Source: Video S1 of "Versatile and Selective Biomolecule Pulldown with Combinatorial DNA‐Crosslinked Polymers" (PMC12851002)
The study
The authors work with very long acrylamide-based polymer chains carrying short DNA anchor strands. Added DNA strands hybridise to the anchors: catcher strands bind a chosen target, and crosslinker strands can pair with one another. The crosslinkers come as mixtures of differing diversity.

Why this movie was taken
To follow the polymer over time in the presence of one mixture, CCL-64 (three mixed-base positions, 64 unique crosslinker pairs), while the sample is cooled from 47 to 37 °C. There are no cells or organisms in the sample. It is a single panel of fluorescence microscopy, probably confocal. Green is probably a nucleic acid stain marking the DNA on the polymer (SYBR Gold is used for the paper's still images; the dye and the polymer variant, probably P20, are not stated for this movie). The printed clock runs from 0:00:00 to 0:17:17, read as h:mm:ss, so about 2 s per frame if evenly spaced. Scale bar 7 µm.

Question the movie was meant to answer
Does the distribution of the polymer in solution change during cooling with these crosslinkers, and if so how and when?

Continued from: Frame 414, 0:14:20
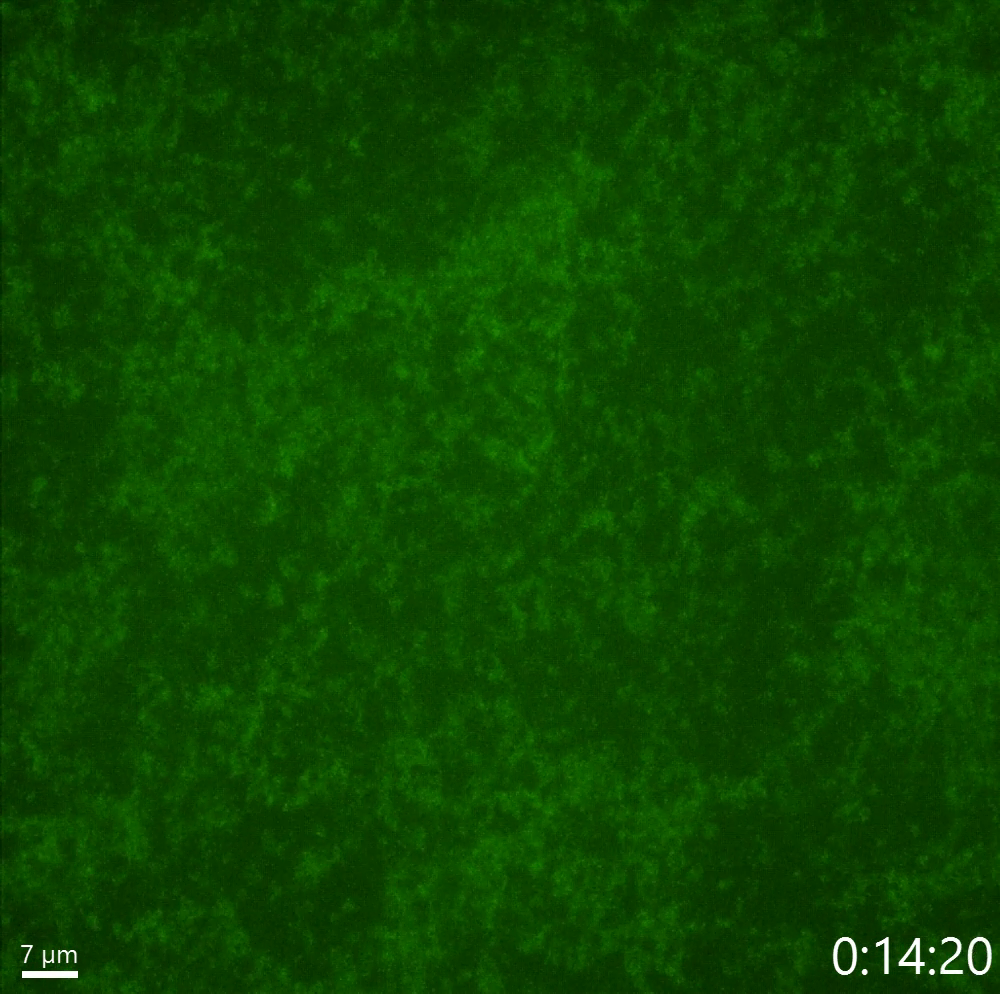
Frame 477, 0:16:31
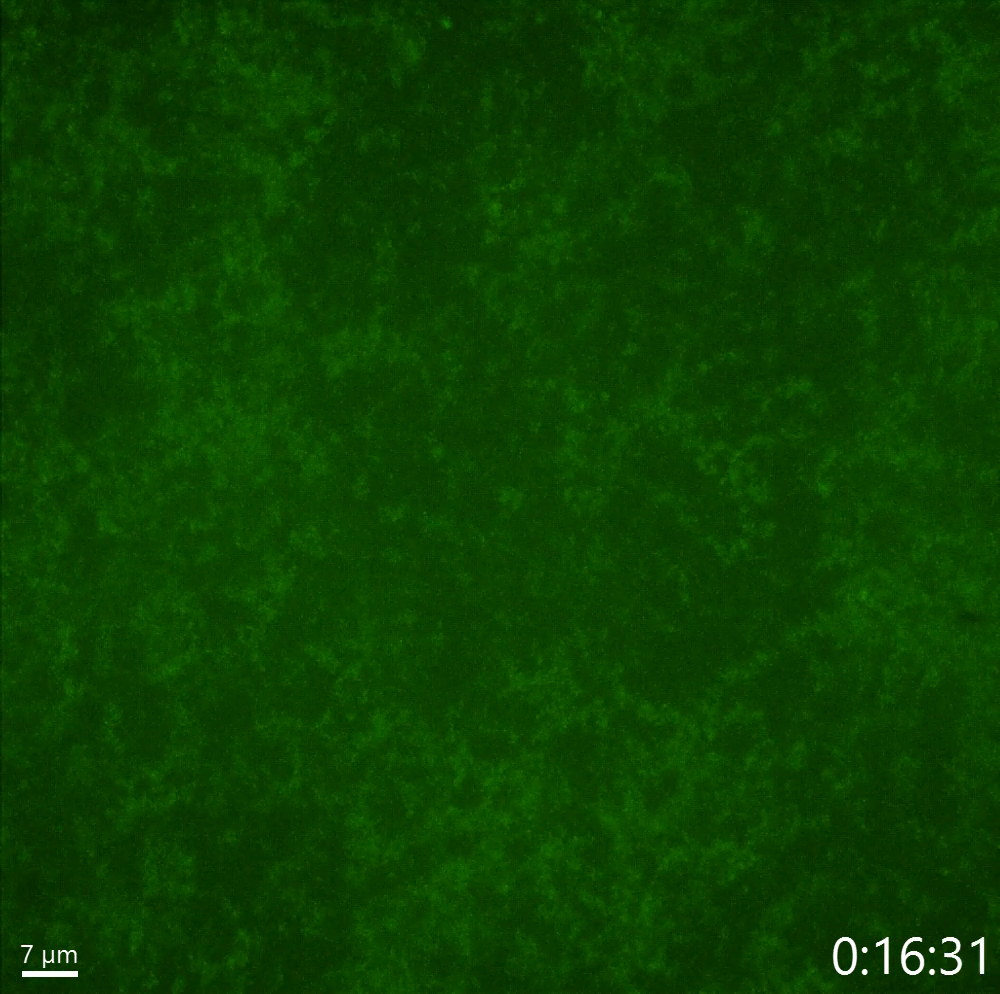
The polymer is still clustered but not locked in place: the DNA-rich cloud near the centre drifts faster again, sliding about 35 µm, mostly sideways, in the first minute and a half (roughly 0.4 µm/s) and some 10 µm more by 0:16:31, while the clouds below it and at its far side shift only a few micrometres. Neighbours moving so differently rule out stage drift alone and argue against one rigid, sample-wide gel. Links within each floc probably hold, while those between flocs are sparse enough to yield to residual flow, although the clouds could also lie at different depths.

As it moves, the central cloud loses its sharp edge and spreads into patches, leaving a depleted region behind it. Shear may be pulling it apart, or it may be leaving focus. The grain within stays ragged and about 2.7 µm wide, as it was two minutes before, with no sign of compaction or rounding. The stain dims further, probably through bleaching or defocus; it never returns to the even field seen at the start, so the polymer has not visibly redissolved.

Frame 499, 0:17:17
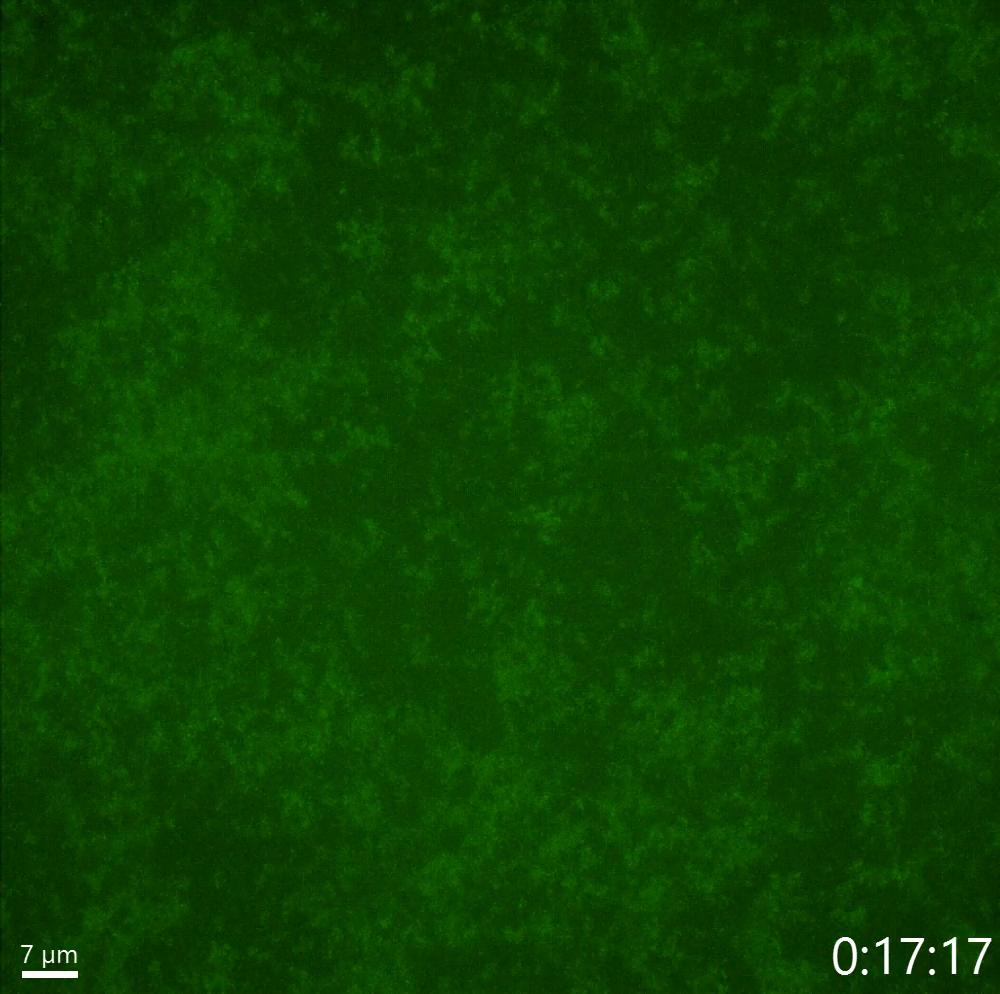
The polymer ends the movie clustered and still mobile, with no new transition in these last 46 s. The DNA-rich cloud that had been sliding sideways stays recognisable and moves only about 6 µm further (roughly 0.15 µm/s), while the cloud below it barely shifts, so residual flow is probably fading again. Beside it, ragged patches 2-5 µm across become clearer in the formerly depleted region. The whole field brightens by about 4% within some 15 s at the same time, so a small focus or illumination change probably contributes, along with patches being carried in; freshly condensing polymer would hardly appear mainly in one place.

Over the whole run, the polymer's distribution did change: chains began leaving the even solution at about 0:00:35, separated mostly within the first three to four minutes, coarsened over several more, then gathered into loose flocs. Crosslinker pairs probably hold each floc too firmly to round up, yet link flocs too sparsely to show a rigid, sample-wide gel. The early onset suggests that CCL-64 begins linking chains near the warm end of cooling, unless the sample cooled fastest at first, but no temperature is shown, so the threshold cannot be read here.

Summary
Very long polymer chains carry DNA anchors, which hold crosslinker strands whose free ends can pair with one another. Cooling should lengthen each pair's lifetime; with many pairs per chain, the polymer could go from dissolved to clustered over a narrow temperature range. At 0:00:00 the signal, probably stained DNA, is nearly even, so the chains are dissolved or in clusters too small to resolve. It begins to turn grainy at about 0:00:35, everywhere within some 10 s, and by 0:02:11 the chains have gathered into patches about 1.5 µm across. Contrast is half built by about 0:01:40 and stops rising near 0:07:00. The patches coarsen into ragged, branched assemblies about 2.5 µm wide with gaps of 4-6 µm or more by 0:10:17. From about 0:12:09 the assemblies group into loose flocs tens of micrometres long. Polymer and particles are carried together by a flow that changes speed and direction; it slows after 0:11:00, one floc slides again after 0:14:20, and the polymer remains clustered at 0:17:17. Durable links probably prevent rounding, while sparse links between flocs let them move separately.

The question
Yes, the polymer's distribution changes, and the movie shows clearly that it does and when. The chains go from evenly spread (the first half minute) to finely clustered (0:00:35-0:02:11), separate further and coarsen (to about 0:10:17) and form loose flocs (0:12:09-0:17:17). They do not visibly redissolve. In the first minutes the gaps dim while the overall stain holds or rises, so polymer really moves into the clusters. The movie answers the "how" only partly: clustering starts everywhere almost at once, but spinodal demixing and many-site nucleation look alike here. No temperature is printed, so the transition temperature cannot be read. Without a crosslinker-free or constant-temperature control, the movie alone cannot prove that cooling or CCL-64 pairing causes the change.

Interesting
The grain grows from about 1.5 to 2.5 µm in ten minutes and then nearly stalls, near 2.7 µm, while flocs reach tens of micrometres and never round up. Crosslinks may arrest fusion, giving open flocs rather than droplets. I am moderately confident, because focus and overlap in depth also affect the grain; FRAP and slow reheating with z-stacks would test it.

The bright particles, many of them present before clustering, gain no depleted zone, do not visibly grow and move with the polymer around them. Polymer may therefore gather without large seeds, and the particles may be debris or unreactive aggregates. I am fairly confident they do not drive the transition; filtering the sample and separately labelling polymer and crosslinker would check this.

The stain loses about a third of its signal after 0:04:30, and fine contrast falls after 0:07:00, although cooling should favour duplex. Polymer may be leaving the focal plane, or the stain may be bleaching; my confidence is low. The fine pattern also lasts longer late on, which could mean firmer links or just calmer liquid. Comparing unexposed regions, taking z-stacks and adding inert tracer beads would separate bleaching, settling and flow, and show whether a weak gel forms.

